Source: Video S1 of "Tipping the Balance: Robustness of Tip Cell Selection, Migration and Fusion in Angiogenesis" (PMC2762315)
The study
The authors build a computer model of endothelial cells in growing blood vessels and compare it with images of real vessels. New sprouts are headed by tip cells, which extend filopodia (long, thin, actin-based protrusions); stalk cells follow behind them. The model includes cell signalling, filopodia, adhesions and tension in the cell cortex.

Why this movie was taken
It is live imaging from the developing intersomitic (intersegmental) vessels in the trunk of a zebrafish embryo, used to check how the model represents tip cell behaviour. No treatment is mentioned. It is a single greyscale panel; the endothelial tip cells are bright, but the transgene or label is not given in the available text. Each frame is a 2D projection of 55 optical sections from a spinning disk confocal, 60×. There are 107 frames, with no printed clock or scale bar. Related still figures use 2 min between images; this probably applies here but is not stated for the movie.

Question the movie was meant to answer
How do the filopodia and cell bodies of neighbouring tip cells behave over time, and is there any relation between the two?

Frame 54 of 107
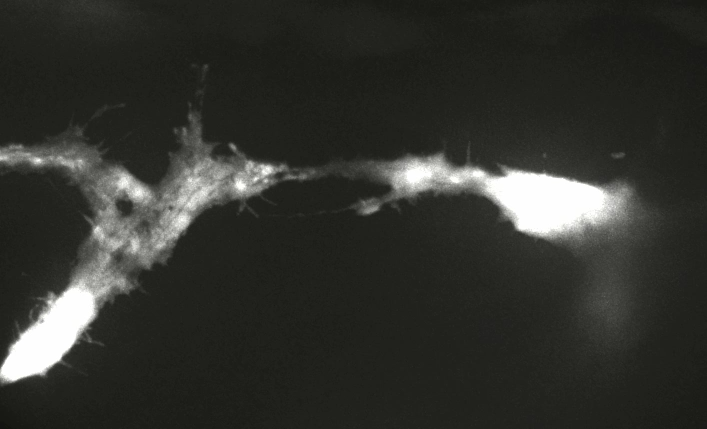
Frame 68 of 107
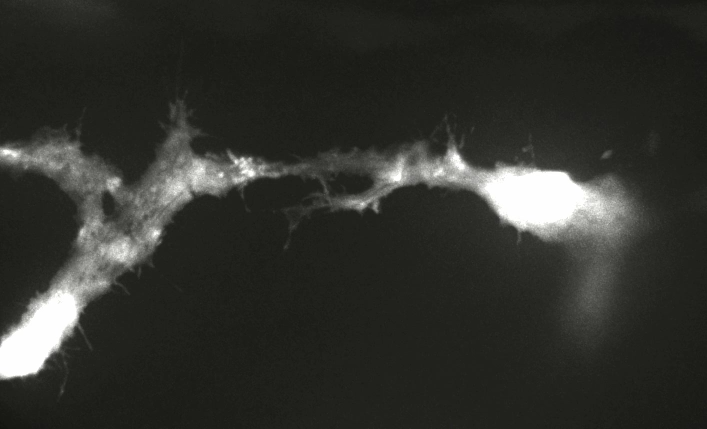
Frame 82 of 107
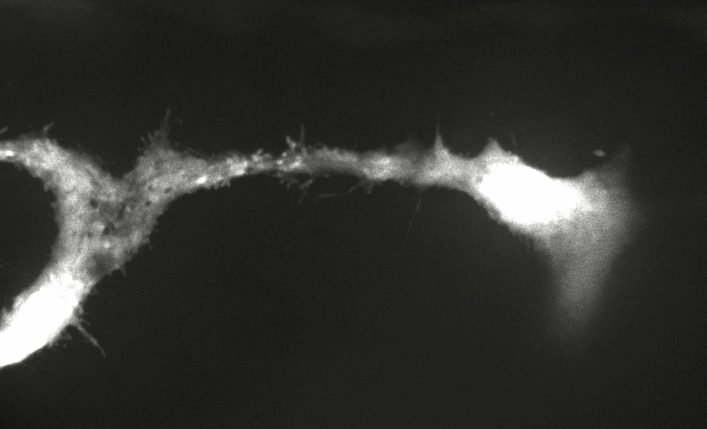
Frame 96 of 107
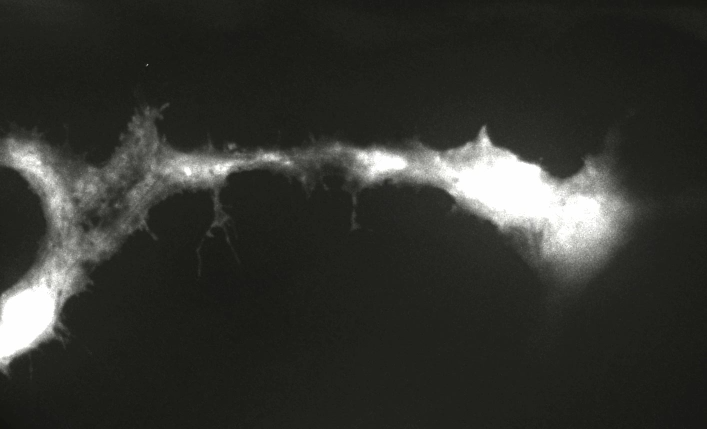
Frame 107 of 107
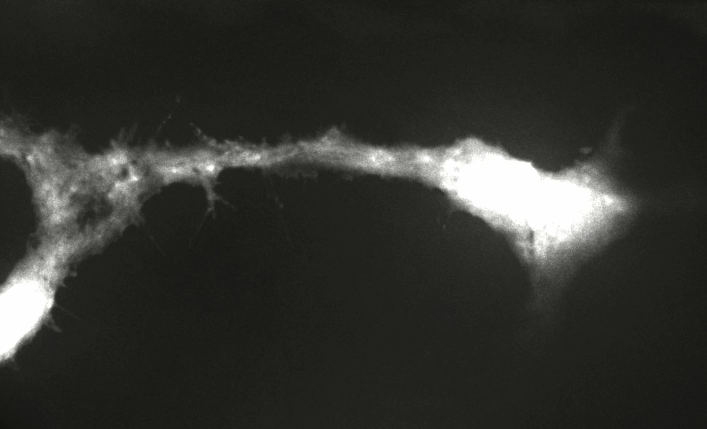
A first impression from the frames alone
Protrusion moves away from the contacting front to sites behind it after bridging. Seen: as the front tapers and loses radiating filopodia (frames 46-54), the dorsal spike grows tall (52-55). The spike later broadens (88-97), and filopodia persist on the trunk base. Inference: contact may locally silence the front and shift actin, tension or tip-like behaviour rearward; Notch signalling across a new contact could change which cell acts as tip. The trunk base and spike were already protrusive before contact, so simple persistence there with loss only at the front is the main alternative.

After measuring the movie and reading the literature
Joined vessel front quiets; relocation not shown
In one joining event in one zebrafish, the left vessel's joining end had fewer thin protrusions for about 30 movie frames and then regrew some, while the side spike behind it stayed as active as before; protrusions rose at the vessel base, but this began before the joining, so a move from front to rear is not shown.

The first reader saw a forked sprout's joining front lose filopodia at about frames 46-54 while a dorsal spike grew tall, and proposed that protrusion moved rearward. The tests that this needs, a Notch reporter, cell borders, an actin or tension label, bridge cutting and more events, cannot be run: there is one event in one fish, labelled with Tg(fli1:EGFP)y1. The other movies opened are simulations.

The front of the left sprout does go quiet. Filopodia not aligned with the bridge fall from 3.8 per frame (frames 1-45) to 1.4 (56-85), then partly return to 2.5 (86-107). Frames with none or one rise from 3/45 to 16/30. The fall survives seven landmark placements and three thresholds. A strict time-shift test does not reach significance (8%), so chance is not excluded. The quieting is not shown for both cells: the right cell's comparable count rises from 2.1 to 4.2, while its total filopodial length falls.

The spike does not gain. Its count is 2.5, 2.6 and 2.2 in the three windows. Its tip is at least 90 px tall in 10/45 frames before bridging and 8/62 after, so the peak at 52-54 is one of several. Figure S6, apparently the same event early on, already shows the long-filopodia spike.

The trunk base is the best case for redistribution. Its count rises from 3.0 to 5.3, its density from 55 to 95 per 100 px, and it varies inversely with the front, though not significantly (r=-0.35, p=0.12). But the rise starts at frames 25-35, when density was already 115, and the trunk end comes from blurred into clearer view. A real trunk increase is likely; its link to the contact is unproven.

The most likely account is temporary quieting of one joining front, with spike and trunk activity that began independently. Cause is untested.

The source paper predicts mutual inhibition and fate flips on fusion in simulation only; in vivo it measures contact and fusion times. The nearest paper, PMC2685470, already reports that filopodia fall on fusion in these vessels, and that protrusion is also inhibited in the rest of the vessel, the opposite of redistribution. What is left is a local, short-lived quieting in one event over probably 3.5 h, which is a lead and not a finding.

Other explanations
1. Rearward redistribution through Notch, tension or actin supply (about 15%). For: trunk count 3.0 to 5.3, inverse front-trunk trend, spike burst at 52-54. Against: trunk rise begins at 25-35; spike flat; left arm falls; front partly regrows while trunk count stays at 4.5. The tests it needs (Notch reporter, actin or tension label, cell borders, bridge cutting, more events) cannot be run here: the label is Tg(fli1:EGFP)y1.

2. Trunk rise is partly a viewing effect (about 50% that it contributes substantially). For: blurred trunk end early. Against: sharp trunk filopodia already in frame 3; the tuft at 66-82 looks real. A brightness check could not settle it because the trunk is saturated.

3. Front loss is only absorption into the bridge (about 20% as sole cause). Against: non-horizontal filopodia also fall.

4. Chance fluctuation of the front (about 15%). For: window test 8%, one event. Against: 16/30 frames with 0 or 1 filopodium, against 3/45 before.

5. General ageing or bleaching (about 10%). For: left arm falls. Against: late regrowth, trunk rise, saturated area does not decline.

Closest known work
Nearest: PMC2685470 (opened). Zebrafish Tg(fli1:EGFP) intersegmental vessels, 28-36 hpf: filopodia rapidly decrease upon fusion, and connection inhibits new protrusions 'in the rest of the vessel', ceasing within 36 hpf; VE-cadherin morphants keep filopodia. Same: loss at the front. Differs: it reports a fall in the rest of the vessel, whereas here spike and trunk continue and the front partly regrows. The movie probably spans only about 3.5 h from 28 hpf (2 min per frame from Text S4), so there is no contradiction. Left as new: only this local, temporary pattern, in one event.

PMC2762315 (source, opened): fate flip on fusion in silico.

PMC4811760 (opened by keyword): restates that anastomosis should force re-selection of tips; no such measurement in passages read.

PMC8380458 (opened by keyword): junction spot-to-ring after filopodial contact; no redistribution in passages read.

PMC7934951, PMC8977097, PMC7387577, PMC6242933 (opened by keyword): background. PMC6557217: abstract only.

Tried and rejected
Redistribution to the spike: rejected. Redistribution to the trunk: not rejected outright; counts rise, but before bridging and without significance. Front loss as bridge absorption only: non-horizontal count still falls. Landmark placement as cause: front fall survives 7 of 7 placements. Corrected from my first draft: trunk density is not 'no higher' overall; it is below the 25-35 value but above the 1-45 mean. Uninformative: trunk brightness (saturated), speck fiducial (jumps), simulations as repeats.

